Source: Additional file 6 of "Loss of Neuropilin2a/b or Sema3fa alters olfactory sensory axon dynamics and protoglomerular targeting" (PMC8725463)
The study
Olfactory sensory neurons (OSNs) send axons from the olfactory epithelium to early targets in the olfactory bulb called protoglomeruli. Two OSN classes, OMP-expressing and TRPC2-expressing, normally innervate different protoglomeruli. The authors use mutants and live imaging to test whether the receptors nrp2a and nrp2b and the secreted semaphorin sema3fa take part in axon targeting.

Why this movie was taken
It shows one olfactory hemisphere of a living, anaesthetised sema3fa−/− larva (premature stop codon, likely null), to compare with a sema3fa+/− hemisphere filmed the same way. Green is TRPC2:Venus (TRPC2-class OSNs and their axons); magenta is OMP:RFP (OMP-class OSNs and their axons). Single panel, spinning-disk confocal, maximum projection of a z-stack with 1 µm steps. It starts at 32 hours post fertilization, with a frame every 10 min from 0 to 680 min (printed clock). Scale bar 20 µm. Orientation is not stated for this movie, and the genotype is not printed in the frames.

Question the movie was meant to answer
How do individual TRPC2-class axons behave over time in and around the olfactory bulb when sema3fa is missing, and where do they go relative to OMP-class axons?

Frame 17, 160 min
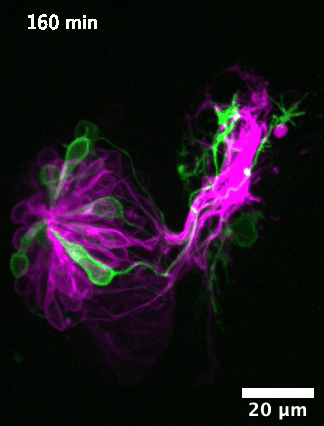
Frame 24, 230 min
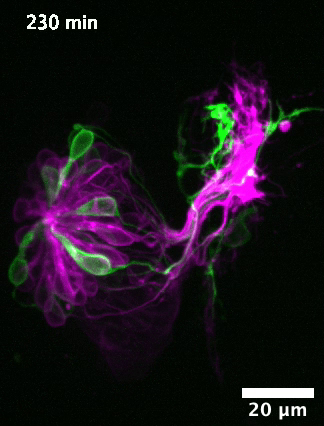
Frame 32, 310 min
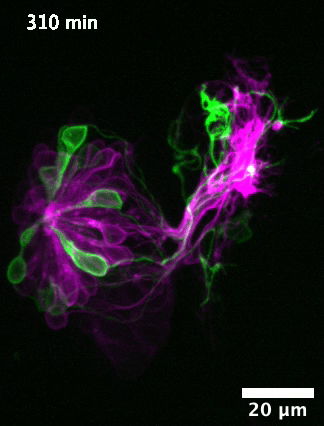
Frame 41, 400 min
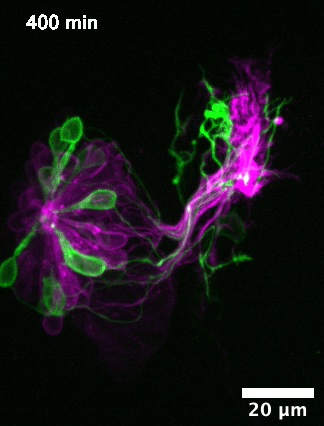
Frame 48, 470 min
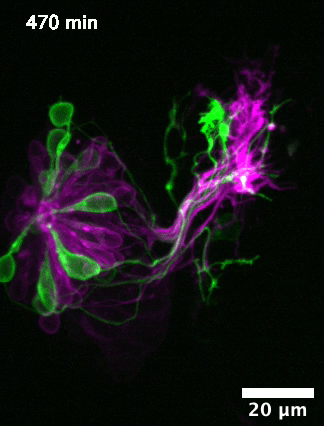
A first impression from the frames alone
A round OMP:RFP-positive body sits at the pivot of the exploring TRPC2-class axon for about 9 hours. Seen: a compact, round OMP:RFP body a few micrometres wide lies outside the neuropil where the far-flank TRPC2 axon bends and branches. The outward arms (160-360 min), the collapsed tip (250 min) and the later hairpin turn (from about 400 min) all start at or beside it. The body shrinks over time. The two signals overlap there in several frames (for example 640-660 min) and separate again by 680 min. The notes treat the base of this axon as fixed but do not mention the body. Inference: it could be an adhesive anchor (an OMP axon end bulb, a shed axon fragment or a small process ending) that holds the TRPC2 axon outside its usual territory. If so, the long exploration would depend on one local object and not directly on missing sema3fa. Chance overlap in depth is possible.

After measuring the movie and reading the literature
Shrinking nerve debris drifts beside a wandering axon
In one mutant fish, a round red-labelled body stays beside the bend of a wandering green nerve fibre for most of nine hours, but it shrinks and moves like debris, and when it drifts off for almost two hours the bend does not collapse, so it is not needed to hold the bend at that time.

What cannot be tested comes first. There is no z-stack, no death or phagocyte marker and no ablation, so contact, debris identity and cause are untested. Everything below concerns one body and one axon in one hemisphere.

The observation holds. A round OMP:RFP body lies outside the neuropil beside the exploring TRPC2 axon from about frame 4, with identity inferred through frames 7-10. It shrinks from 3.8 to 1.4 µm, confirmed with a fixed threshold, and loses about 60% of its red while the epithelium loses about 30%. It is within 1 µm of TRPC2 signal in 41 of 54 frames, against 26% expected for points equally far from the neuropil.

A required anchor is not supported. The body is not fixed: it moves about 10 µm in frames 4-16 against under 3 µm of tissue drift. In the single separation, 520-620 min, it is 1.4-4.3 µm from the elbow in 11 of 11 frames, and the bend persists. The elbow moves at 1.9 µm/h, against 1.5 µm/h before. This tests only the late hairpin; a role before 510 min is open.

Some measurements go the other way. Body and elbow steps correlate while together (r=0.59 and 0.57, 13 steps, shared tissue motion not removed). Inward speed rises from 0.43±0.25 to 1.05±0.14 µm/h on separation, and the elbow reverses its y direction when the body rejoins. These fit intermittent contact, slight support or shared tissue motion. A broader flow test found no link, but its controls were uneven.

Other hemispheres separate body from bend. A body at a pivot is seen in 0 of 3. Shrinking bodies were tracked in two heterozygotes, 2.3 to 1.3 and 2.5 to 1.4 µm, and neither is nearer TRPC2 axons than chance (35% against 45%; 0% against 2%). In nrp2a-/- long outward axons bend with no such body, and in nrp2a+/- an axon branches outward without one.

The simplest account is OMP-class debris, free or inside an unlabelled cell, that the axon may touch or move. Its life of over ten hours is long beside the roughly five hours for cut lateral-line axons. The source reports OSN apoptosis and axon fragmentation, equal across genotypes; the body is visible but unmarked in Fig. 6D, and supplemental figure 1 does not address it. The paper's dwell-time result rests on 28 against 20 measurements, so one body does not threaten it. What is new is a small descriptive case.

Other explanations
(1) Adhesive anchor: for, 76% proximity, coupled steps, small inward speed-up and later reversal; against, body moves about 10 µm, bend survives 110 min apart, bends without bodies elsewhere. About 12%. (2) Intermittent contact or towing of debris: for, coupled steps (n=13), a small body at the leading tip in frames 7-10; against, no coupling to local green flow over frames 16-52. About 35%, compatible with debris. (3) No contact, shared space and shared tissue motion: for, neuropil flow correlates with body steps, projection only; against, 96% against 38% in frames 30-52 and return at 640 min. About 30%. (4) Living OMP end-bulb: against, no visible neurite, steady shrinkage. About 8%. (5) Bleed-through, bleaching, saturation or spliced frames: excluded as the cause of body or shrinkage.

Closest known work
Nearest: PMC8725463 (opened): same movie, reports OSN apoptosis, fragmenting axons and lingering TRPC2 axons; differs in never describing this body or its relation to the axon. PMC3780720 (opened): cut zebrafish lateral-line axons fragment at about 3 h and are cleared by about 5 h, with leukocytes needed; same kind of debris, but after injury and faster. PMC10110399 (abstract only): skin Langerhans cells engulf axon debris. PMC5637265 (abstract only): normal OSN targeting. Left as new: only one long-lived OMP body beside an exploring TRPC2 axon, described in one hemisphere. No listed search hit described debris anchoring a growing axon, but most were seen as titles and openings only.

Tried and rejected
Patch-flow coupling: no link to local green flow; its positive controls were strong at the elbow (r=0.86, 0.90) but modest for epithelium red against green (0.41, 0.51), so the null is weak, and the direct body-elbow test came out positive. My first wording, that the elbow kept the same drift after the body returned, was wrong: its y direction reversed. Time-shift test: fraction within 1 µm falls from 0.76 to 0.43 at 20 frames with little change over lags 1-3, slow co-location only. Blob counts mix cell parts and debris, not used. Neuropil centroid confounded by bleaching and threshold, not used. Tracker in nrp2a+/- failed at frame 12 and after about 27, excluded.

